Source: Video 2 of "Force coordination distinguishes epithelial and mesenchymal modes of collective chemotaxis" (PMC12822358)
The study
The authors dissect cephalic neural crest from Xenopus laevis embryos, culture it as small clusters, and compare clusters that differ in developmental stage or in E-cadherin, a cell-cell adhesion protein, to study how they move with and without a chemical attractant.

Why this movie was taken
It is the test without attractant. Clusters were plated on fibronectin-coated dishes and filmed for about 6 h. Three panels, left to right: cluster from a stage 13 embryo (St13); from a stage 17 embryo (St17); from a stage 17 embryo overexpressing E-cadherin-GFP after mRNA injection at the eight-cell stage (St17+E-Cad). Red is H2B-RFP, marking nuclei (written H2RFP in the right panel); green, right panel only, is E-cadherin-GFP. The grey image appears to be transmitted light. The printed clock, read as hours:minutes, runs from 00:20 to 06:00 over 18 frames, so about 20 min per frame. Scale bar 100 µm.

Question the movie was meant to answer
How does the spacing between cells in each type of cluster change, if at all, over time on fibronectin?

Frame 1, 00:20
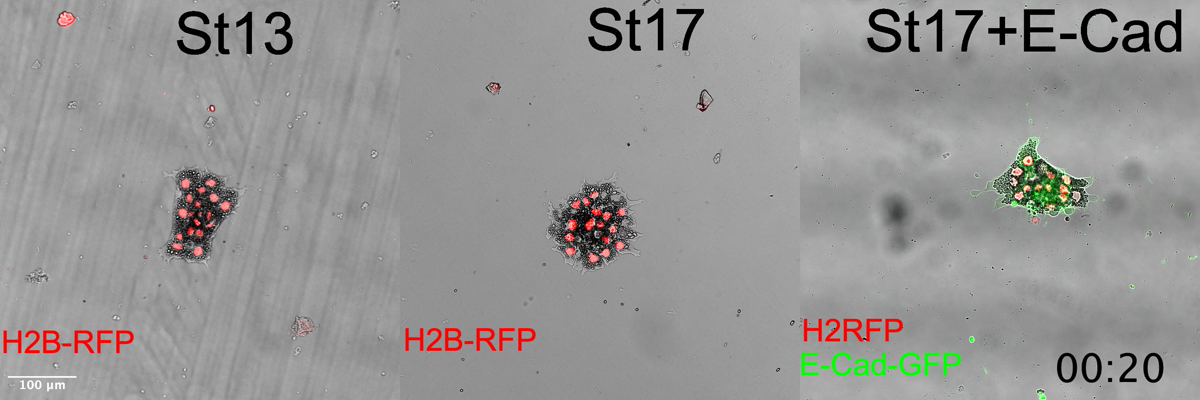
Cephalic neural crest cells arise at the border of the neural plate and later migrate as groups through fibronectin-rich matrix. On a dish, integrins grip fibronectin while actin pushes out lamellipodia, and cadherins hold neighbours together. In Xenopus, crest cells are known to shift from E-cadherin toward N-cadherin as they become migratory, and this switch turns on contact inhibition of locomotion, in which touching cells repolarise and move apart; E-cadherin suppresses it (PMC4552721). With no attractant here, the balance between cohesion and this mutual repulsion should decide whether a cluster holds or disperses. The comparison asks whether stage sets that balance and whether added E-cadherin can shift a stage 17 cluster back toward cohesion.

At 20 min all three clusters are still compact and attached, each with roughly fifteen H2B-RFP nuclei packed among dark granules, probably yolk and pigment. Many stage 17 cells carry no H2B-RFP: their nuclei show as pale, granule-free ovals, so the marker samples only part of that cluster. Stage 17 cells already extend fine protrusions around the whole rim, and stage 13 cells show shorter ones, so both engage the substrate without separating. In the E-cadherin cluster, E-cadherin-GFP outlines the membrane, including broad lamellae and blebs at free edges, and is strongest in the crowded centre, where stacked contacts and internal pools may both contribute. Overexpression therefore has not blocked spreading, and nuclear spacing provides the baseline for what follows.

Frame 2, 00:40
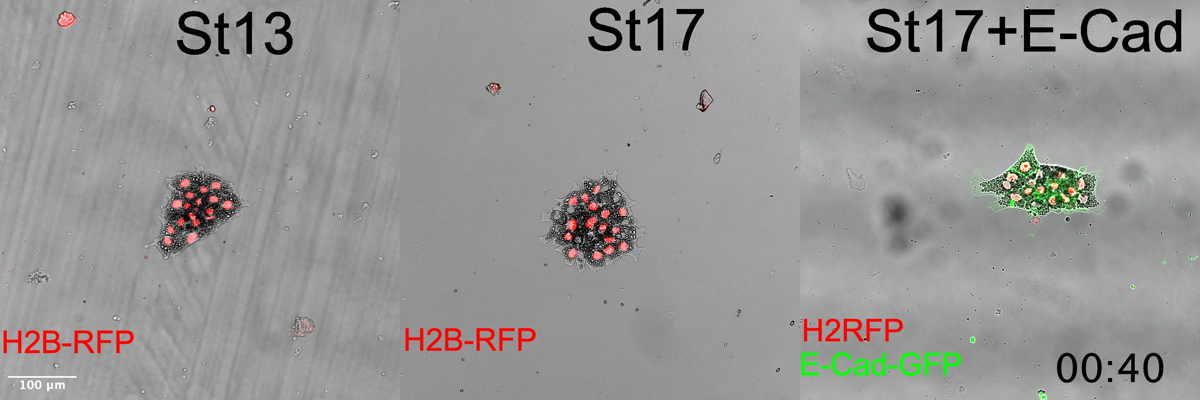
The cells of the E-cadherin cluster are pulling on fibronectin in opposing directions while staying joined, so the group stretches into a spindle instead of breaking up. At one end, a thin process has been replaced by a broad fan-shaped lamella, with the granule-filled cell body advancing behind it. Cells at the opposite end also spread outward, and the rounded blebs along one side have given way to flatter membrane. Probably actin-driven protrusion is taking over from pressure-driven blebbing as adhesion matures. E-cadherin-GFP now traces the border between the pointed corner cell and its neighbours, consistent with contacts that carry this tension.

The stage 13 cells rearrange from an elongated block into a triangle, yet their nuclei stay packed, so they are motile without separating. The stage 17 cluster loosens slightly at its rim, but no cell detaches. The nuclear spacing differences are still too small to separate the conditions.

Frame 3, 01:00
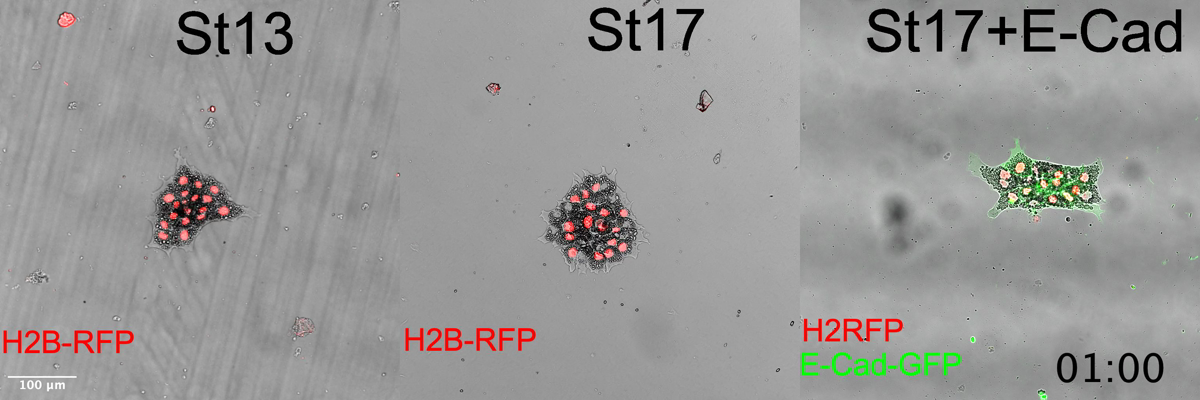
The E-cadherin cluster is now held in tension between a few anchored corners. Its margin has changed from a spindle to a near-rectangle, with protrusions concentrated at the corners and smooth, slightly concave edges between them. The lumpy lower side has straightened. In other cohesive epithelial groups, contractile actin running along the margin keeps such edges smooth and suppresses protrusion there; that is probably happening here, though actin is not labelled. The corner cell's broad lamella has narrowed into a branched process while its body stays in place, so protrusion is turning over without carrying the cell away. Inside, E-cadherin-GFP forms more line-like signal between nuclei, consistent with contacts being drawn taut. The nuclei spread modestly along the stretched axis as their cells flatten and extend, but no gap opens between cells, so this wider spacing is stretch rather than separation.

The stage 13 cells extend a sharper point at one corner but keep their nuclei packed. The stage 17 cells bulge individually at the rim, giving a more uneven outline, yet none has left. Adhesion still outweighs any repulsion in all three clusters.

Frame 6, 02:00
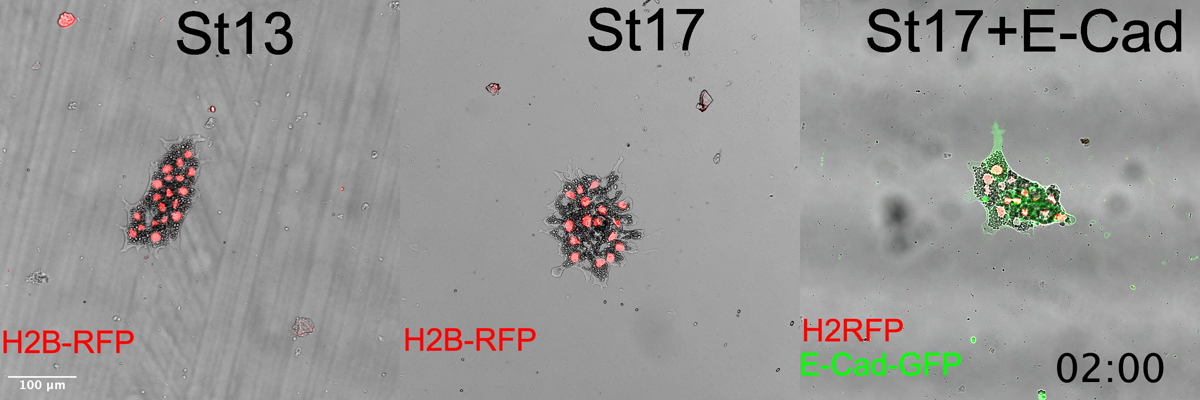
The E-cadherin cluster has lost its grip on fibronectin at one end and recoiled without breaking up. It held its stretched rectangle until about 01:20. By 01:40 the far corners had pulled in and the group had shortened into a wedge, with its nuclei crowded together and E-cadherin-GFP concentrated among them. Small E-cadherin-GFP-positive scraps stay on the dish beyond the recoiled end, as expected if retracting tips tear free of their anchors. This fits contractile tension that cell-cell contacts withstood better than the substrate anchors did. The anchors may also be weak: in earlier work, E-cadherin-overexpressing crest had fewer and smaller focal adhesions and lower traction at free edges (PMC4552721). A corner cell at the opposite end then extends a long process, so protrusion continues.

The stage 17 cells are starting to loosen: clefts now divide rim cells, which point outward around the whole perimeter, as expected if contact inhibition directs protrusions away from neighbours. All still connect at the centre, so this is partial separation.

The stage 13 cells withdraw their pointed corner by 01:20, then remodel into a narrow column. Their nuclei, previously crowded at the centre, spread more evenly along it, probably as overlapping cells intercalate. A small internal gap opens, but the outer margin stays continuous, so neighbours rearrange without dispersing.

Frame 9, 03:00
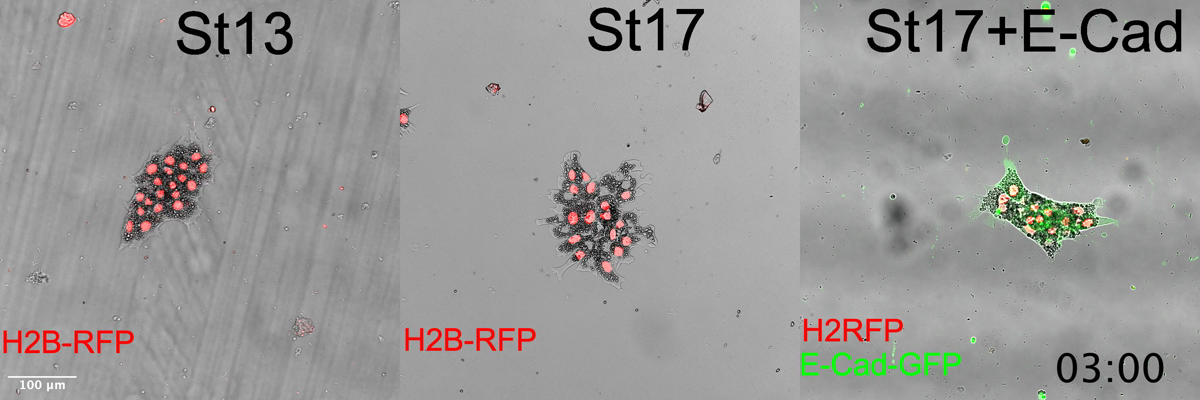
The stage 17 cells are now opening gaps between themselves, turning a compact cluster into a loose network. The rim clefts deepen inward, and by 02:20 to 02:40 narrow cell-free slits appear between some cells; the rounder pale patches inside are mostly nuclei without H2B-RFP, so the interior is still largely filled. By 03:00 a deep cleft separates two arms of cells, and nuclei sit slightly farther apart, except for a small central group. Narrow bridges still join most cells, so neighbours are probably repolarising under contact inhibition and pulling on contacts that have not yet given way.

The stage 13 cells contract their column into a broader, tapered block. The small internal gap closes by 02:20 and nuclei stay tightly packed, so cells that shift position remain in contact.

The E-cadherin cells regain traction at the recoiled end: the tip cell sends out new processes, a second cell comes to lie beside it, and another corner forms along the lower margin. At the opposite corner, the long process thins to a stalk, leaving an E-cadherin-GFP-positive bulb behind as a fresh lamella grows. Probably its tip stayed stuck to fibronectin while the cell pulled back. Turnover of anchors therefore reshapes this cluster without opening it.

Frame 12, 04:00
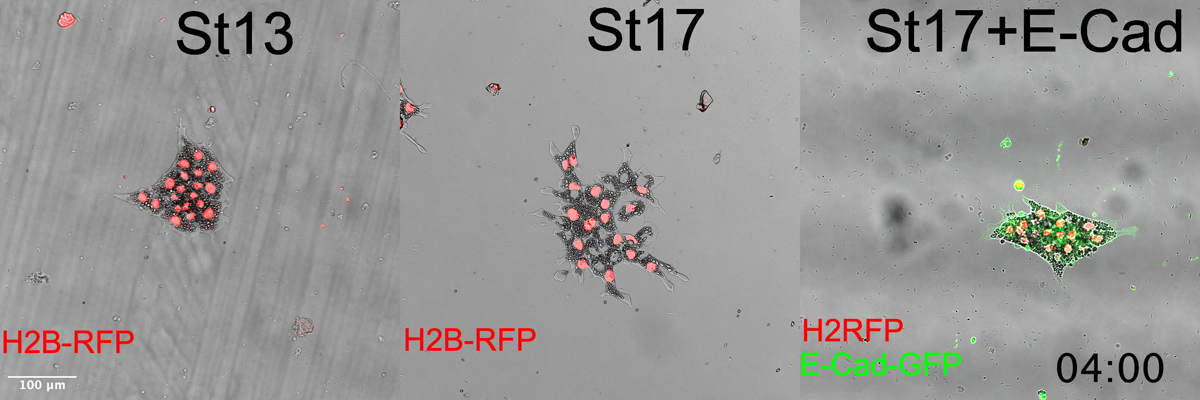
The stage 17 cells continue to disperse, so the cluster is becoming a branched network. The arm beyond the cleft is joined only by a narrow neck at 03:20, then reconnects more broadly, and a slit open at the cluster's centre at 03:20 has closed by 03:40. By 04:00 cells curve around a large open bay, in which one labelled cell already stands apart, with clear space around its granule-filled body. Outer cells extend long processes outward. Contacts are probably forming and breaking repeatedly, with repulsion winning slowly; apart from the cell in the bay, nearly all remain linked.

The E-cadherin cluster recoils again by 03:20: its stalked corner cell draws back while the E-cadherin-GFP-positive bulb stays on the dish, supporting the earlier idea that its tip remained stuck. New lamellae and processes then restore a four-cornered shape with nuclei still crowded. A rounded body carrying both labels appears nearby, possibly a dying cell or fragment, but its origin is unclear. Short, bacterium-like rods are also increasing in this dish, a possible stress that the other two clusters do not share.

The stage 13 cells pull in their tapered end and send out a new side corner, forming a triangle without gaps. Cohesion thus persists despite active protrusion in both compact clusters.

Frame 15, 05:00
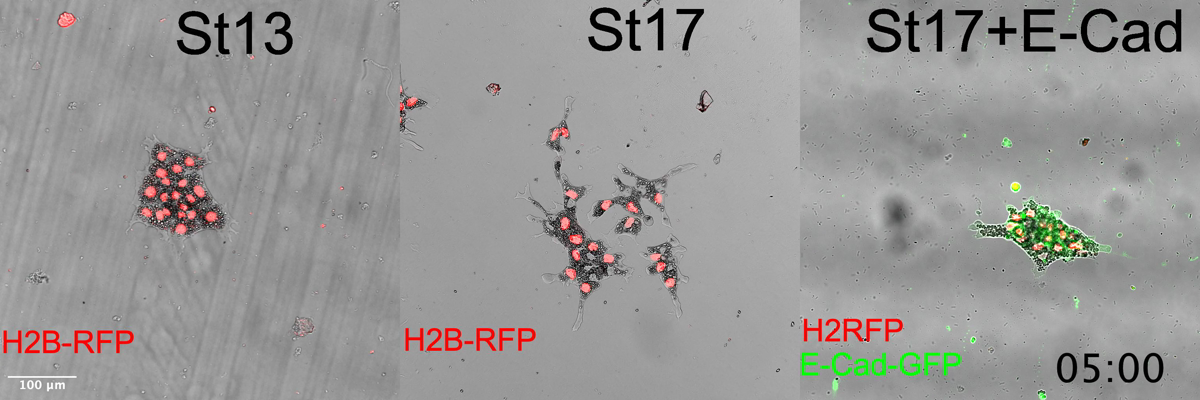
The stage 17 cells now cross from a linked network to true dispersal, as contacts fail at narrow bridges. By 04:20 the upper arm has split from the main body, across the bay where the single cell remains alone. The outermost pair then pulls away: at 04:40 its rear nucleus is drawn into a thin rod, and by 05:00 that nucleus has been drawn up beside its partner, as expected if the trailing cell body is hauled forward against a lingering attachment. Last, between 04:40 and 05:00, a group with three labelled nuclei, the trio, breaks off the opposite side. Separation is not one-way, since the lone cell comes to lie against the upper group. Long processes mostly point into free space, consistent with contact inhibition, and some cells stay joined in small groups, so adhesion persists even where the cluster has broken.

The stage 13 cells withdraw their corners into a compact block. The E-cadherin cells shorten at one end by 04:40, then re-extend it while the opposite tip lengthens. Neither cluster visibly loses a cell in this interval, despite comparable remodelling.

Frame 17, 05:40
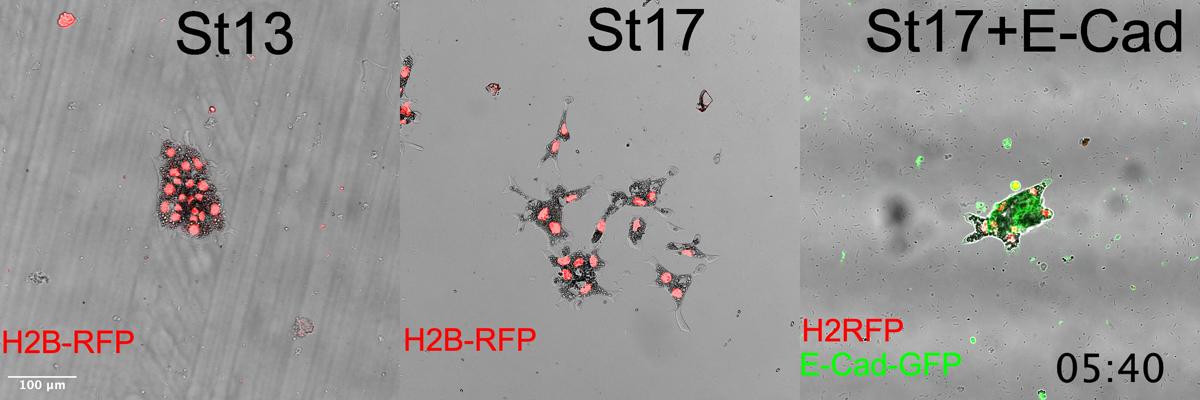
The stage 17 cells keep fragmenting because the contacts that survived earlier are now failing too. By 05:20 one labelled cell has left the trio, and the lone cell has separated again from the upper group, so its contact was transient. By 05:40 the main body has split in two, while the outermost pair's nuclei sit farther apart. A stretched cell remains tethered to the upper group by a thin process. Small groups persist, so dispersal is still incomplete.

The E-cadherin cells recoil again: by 05:20 the extended tip has collapsed into a rounded, blebbed edge, probably as contractility pressurises cells that lost their anchors. The bacterium-like rods in this dish have kept multiplying, so declining culture health could contribute to this collapse. By 05:40 new corners form and one edge is drawn straight. E-cadherin-GFP now forms a dense meshwork in the centre, where nuclei no longer show although the dish surface stays in focus, probably because piled-up cells lift them out of the focal plane; spacing there cannot be judged, but the margin stays intact.

The stage 13 cells narrow into a tapered column with nuclei still packed, again changing shape without parting.

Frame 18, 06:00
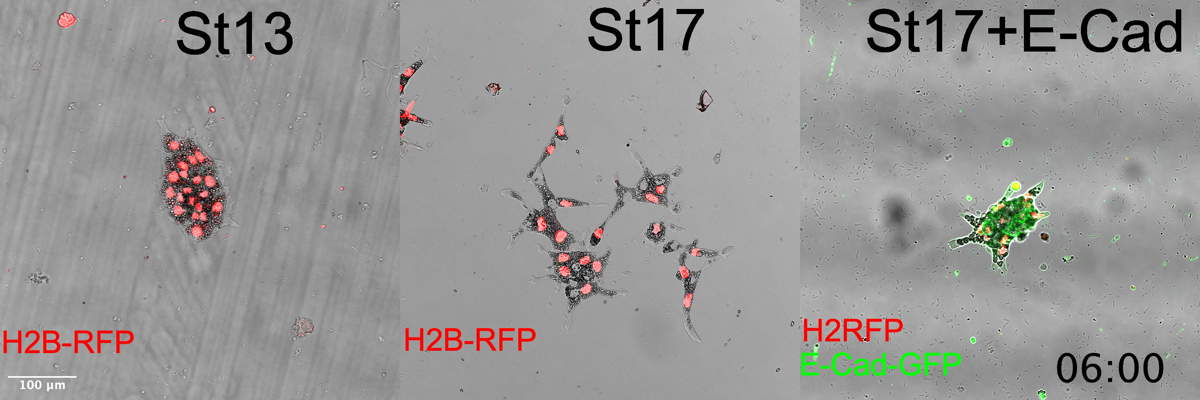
The stage 17 cells keep touching and parting instead of simply scattering. The former trio comes back together as its separated cell meets the pair, the two halves of the main body again lie edge to edge, and the outermost pair stretches a process back to the group below it. The tethered cell's body stays compact at the end of a long, thin process to the upper group. The cell alone in the bay rounds up and its nucleus becomes irregular, perhaps through detachment, division or death. Residual adhesion probably allows the brief reunions, but labelled nuclei remain far more widely spaced than at the start: the mean distance to the nearest one has risen from about 17 to 30 µm.

The E-cadherin cells regain traction all round, sending out several narrow processes, one reaching the rounded body beside them and another drawing a nucleus toward its base. Small nuclear signals reappear in the centre among E-cadherin-GFP, supporting the idea that those nuclei were out of focus. The stage 13 cells round into a spindle with packed nuclei.

Over six hours, then, only unmodified stage 17 cells disperse. Added E-cadherin keeps stage 17 cells together without abolishing protrusion. This fits stronger adhesion, but also suppression of contact inhibition by E-cadherin, shown in earlier work (PMC4552721); one cluster per condition is shown.

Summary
Neural crest clusters on fibronectin balance protrusion and traction, which pull cells outward, against cell-cell adhesion. Contact inhibition of locomotion, known in migratory Xenopus crest and suppressed by E-cadherin (PMC4552721), tends to drive touching cells apart. All three clusters start compact at 00:20 and all extend protrusions, so they differ in whether contacts survive that pull.

The stage 13 cells change shape repeatedly through 06:00, from block to triangle, column and spindle. They shift position but keep their nuclei close and shed no cell.

The stage 17 cells loosen at the rim by 02:00, open narrow slits by 02:20–02:40 and form a branched network by 04:00, when one cell already stands apart. Groups separate from 04:20, and by 06:00 small groups and single cells lie far apart, some still linked by thin processes or touching again.

The E-cadherin-overexpressing stage 17 cells stretch between anchored corners, then recoil around 01:40, 03:20 and 05:20. They re-extend each time without losing their joined margin, probably because their contacts hold better than their substrate anchors.

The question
Spacing increases markedly only in the unmodified stage 17 cluster. Its labelled nuclei spread from about 36 µm around their centre (root mean square) at 00:20 to 49 µm at 03:00, 86 µm at 05:00 and 101 µm at 06:00, while the mean nearest labelled neighbour moves from about 17 to 30 µm. Many of its cells are unlabelled, so these are distances within a sample. Stage 13 nuclei end as they began, about 17 µm from the nearest neighbour and 35 µm around their centre. The E-cadherin nuclei spread by about a fifth while the cluster is stretched at 01:00–01:20 and return after the recoil; late on many are obscured, so crowding at 05:20–06:00 cannot be measured.

The movie answers the question clearly for these three clusters, but only partly in general, since it shows one cluster per condition. The authors' Video 1 shows the same contrast between stages 13 and 17. The result supports added E-cadherin being sufficient to restrain dispersal, but cannot separate stronger adhesion from suppressed contact inhibition, and does not show that endogenous E-cadherin holds stage 13 cells together. Bacterium-like rods multiply in the E-cadherin dish only, so its late behaviour needs repeating in a clean culture; its first recoil precedes most of that growth.

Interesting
1. The E-cadherin cells do not simply revert to stage 13 behaviour. They recoil repeatedly and their centre becomes dense, whereas stage 13 nuclei stay visible. Excess E-cadherin may raise tension, or weaken anchorage, since such crest cells had fewer focal adhesions and less traction at free edges (PMC4552721); contamination may add to the late collapse. The recoil is clear, the piling only probable. Confocal stacks, traction force microscopy and graded E-cadherin doses would test this.

2. Stage 17 cells meet again after parting: a lone cell joins and leaves the upper group by 05:20, and by 06:00 the former trio reunites and the halves of the main body touch. This could be chance, residual N-cadherin adhesion or the known C3a-based co-attraction (PMC3272547). The contacts are clear, the cause is not. Tracking cells with C3aR or N-cadherin blocked would separate these.

3. A trailing nucleus is drawn into a rod at 04:40 as a stage 17 pair pulls away, then lies beside its partner at 05:00. Lingering attachments may load the nucleus during separation. I am moderately sure, from one event. Faster imaging with labelled actin and lamin, plus myosin inhibition, would test it.

